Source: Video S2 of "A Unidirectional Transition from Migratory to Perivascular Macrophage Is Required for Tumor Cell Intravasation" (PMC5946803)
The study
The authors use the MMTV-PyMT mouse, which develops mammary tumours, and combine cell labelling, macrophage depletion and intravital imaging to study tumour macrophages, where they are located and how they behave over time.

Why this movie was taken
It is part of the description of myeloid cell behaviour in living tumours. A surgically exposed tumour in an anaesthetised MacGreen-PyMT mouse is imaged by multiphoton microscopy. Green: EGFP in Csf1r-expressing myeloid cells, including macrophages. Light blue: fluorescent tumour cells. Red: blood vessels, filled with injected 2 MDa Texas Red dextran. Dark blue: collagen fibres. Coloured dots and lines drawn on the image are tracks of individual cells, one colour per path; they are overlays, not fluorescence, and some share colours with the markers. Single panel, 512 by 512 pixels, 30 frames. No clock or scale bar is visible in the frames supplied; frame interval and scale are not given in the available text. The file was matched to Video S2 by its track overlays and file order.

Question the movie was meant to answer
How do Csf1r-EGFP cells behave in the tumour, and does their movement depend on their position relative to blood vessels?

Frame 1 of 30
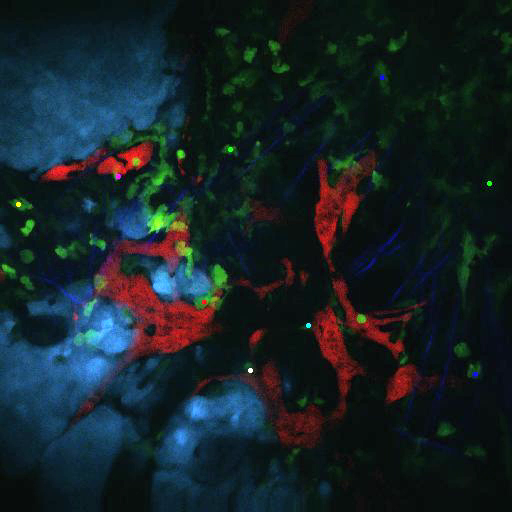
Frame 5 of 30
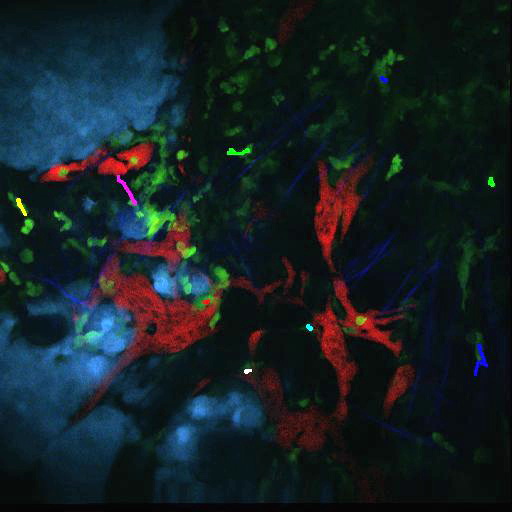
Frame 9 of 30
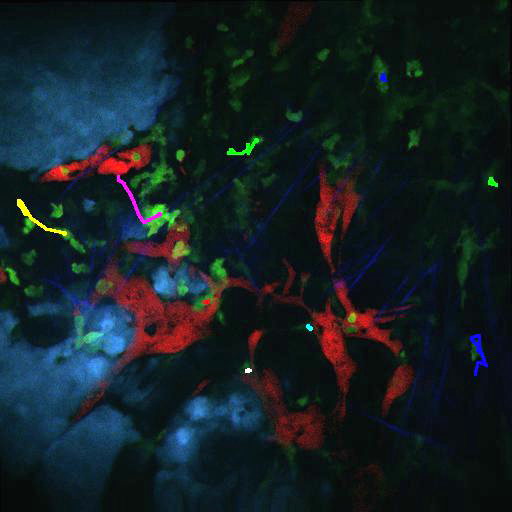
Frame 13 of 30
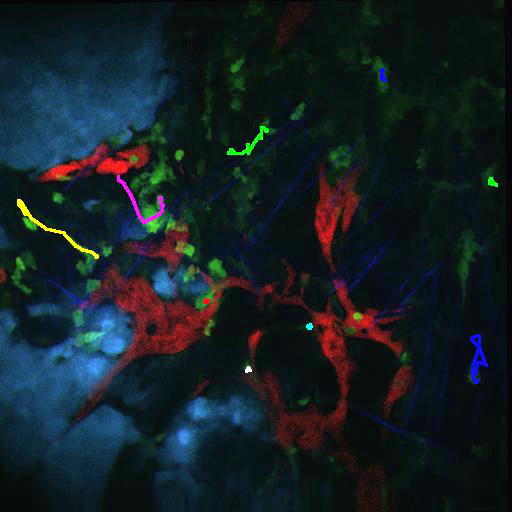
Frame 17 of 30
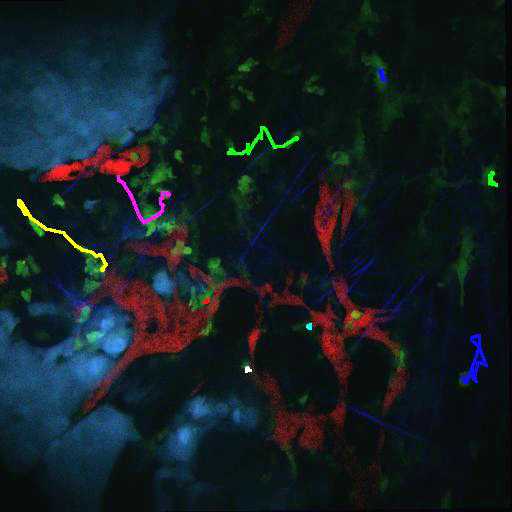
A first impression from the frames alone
Dense myeloid cluster beside a rounded dark-blue body breaks up as that body fades. Seen: at frames 1-5 a compact, very bright EGFP mass abuts a rounded, non-fibrous body in the collagen channel, several cells wide. The magenta-tracked runner heads almost straight into the mass (2-7). The mass then splits into separate dimmer cells (about 9-20), and the rounded body weakens to little more than thin fibres. By 25-30 only small cells remain. The notes use the cluster as a fixed landmark and do not report its dispersal. Known: myeloid cells can swarm around damaged cells or debris and disperse when it is cleared. Inference: this may be the end of a clearance or matrix-remodelling swarm. Focus drift or bleaching could fade both signals together, but the mass also changes from one body into several.

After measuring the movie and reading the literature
Fading cell cluster is probably focus drift
A bright clump of immune cells and a neighbouring blue lump seem to vanish together, but another movie of the same spot, apparently filmed at the same time at another depth, still shows the lump as a tumour nodule, so the image plane most likely slid off it; whether the immune cells also dispersed is not settled.

What cannot be tested comes first. There is no z-stack, no death dye and no protease probe, so the swarm mechanism is untested and the cluster cannot be looked for just outside the plane. Everything below concerns one cluster and one body in one field.

In this living mouse breast tumour a bright group of Csf1r-EGFP cells lies against a rounded blue body near a small vessel. The first reader saw the group break up as the body faded and suggested a clearance swarm coming to its end.

The fading is real. By frames 23-24 the cluster keeps 33% of its green and the body 41% of its blue. The break-up is weaker: green fragments stay at three to five without a trend, although one piece separates and the magenta-tracked cell passes through.

The body is about 80% tumour-coloured, not mainly collagen. Its fading is not local. Six of eight tumour regions lose 30% or more of their blue, while fibres and a vessel elsewhere brighten.

Video S1 shows the same field at another depth. The two movies also run in step. Brightness changes match at zero lag in a first test (r=0.88; unrelated movies show none). In a second, 285 of 435 region pairs peak at zero lag; without the two regions of the first test it is 63 of 120, with a lower median correlation of 0.39. Registration edges agree (r=0.92). I infer slices of one stack. At the body's position Video S1 still holds a smooth tumour nodule at frames 20-25, and five of the six fading regions keep 80% or more there; one does not. The nodule itself loses a fifth of its blue and a third of its area in Video S1, as drift predicts but as shrinkage would too.

For the cluster the evidence is thinner. A faint green haze beside the nodule in Video S1 rises after correction for bleed-through, but was flat without correction, and no sharp cluster appears. Ordinary departure of cells remains a serious alternative.

The paper's Fig S2 uses this field and outlines neighbouring cells as perivascular. It does not remark on the fading, the drift or the shared field in what I read; Figs 1-4 do not show it. The nearest other paper opened, PMC12637611, describes transient myeloid clusters over weeks in another organ. I score the claimed joint disappearance as a depth artefact, with nothing biological left as new.

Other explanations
Ordinary departure of cells from a group beside a vessel, unrelated to the body: about 0.3 as main cause of the cluster's loss. For: one separating piece and one transiting cell; no sharp cluster in S1. Against: fragment count shows no rise; plane change is measured at the same spot.
Clearance or matrix-remodelling swarm ending: about 0.03. Against: body still present at another depth, 5 other tumour regions fade too, body-cluster changes uncoupled frame to frame. Mechanism not directly tested.
Nodule shrinking or moving: about 0.06. For: area loss in S1 as well. Against: 6 of 8 regions, vessels and fibres change together.
Bleaching or dimming: a possible minor part. For: S1 nodule loses 20%. Against: TL keeps 88% and bigLL 108% in S2, fibres and a vessel brighten.
Body as collagen: unlikely as main signal (nodule colour in S1 0.66 vs tumour 0.70).

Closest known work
PMC5946803 (source, opened): same movie; motile stromal versus static perivascular cells; does not report the fading. PMC12637611 (opened in passages) is the nearest other paper: transient dense myeloid clusters in mouse oral premalignant lesions, followed over weeks; shared idea is clusters that form and go, different organ, time scale and lesion fate. PMC8648768 (not opened): comment on neutrophil swarm control. PMC10164931 (not opened): breathing motion hampers intravital imaging. What is left as new: no biology; only the practical point that Videos S1 and S2 appear to be the same field at two depths with drift.

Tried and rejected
First boxes in a check were misplaced and were replaced in a check. A check's margin test found none; checks did. The thin-vessel box in a check was dominated by a fading tumour lobe; a tighter one in a check rose only from 46 to 57 after a dip. Uncorrected green at the cluster site in S1 was flat. The synchrony rests partly on two regions: without them median r falls to 0.39. That S1 simply precedes S2 was considered and is disfavoured by the lag-0 match. smallTL fades in both movies, against a pure drift reading for it. Whole-field bright-green counts include green overlay and are not used. Literature searches found no report of this event.

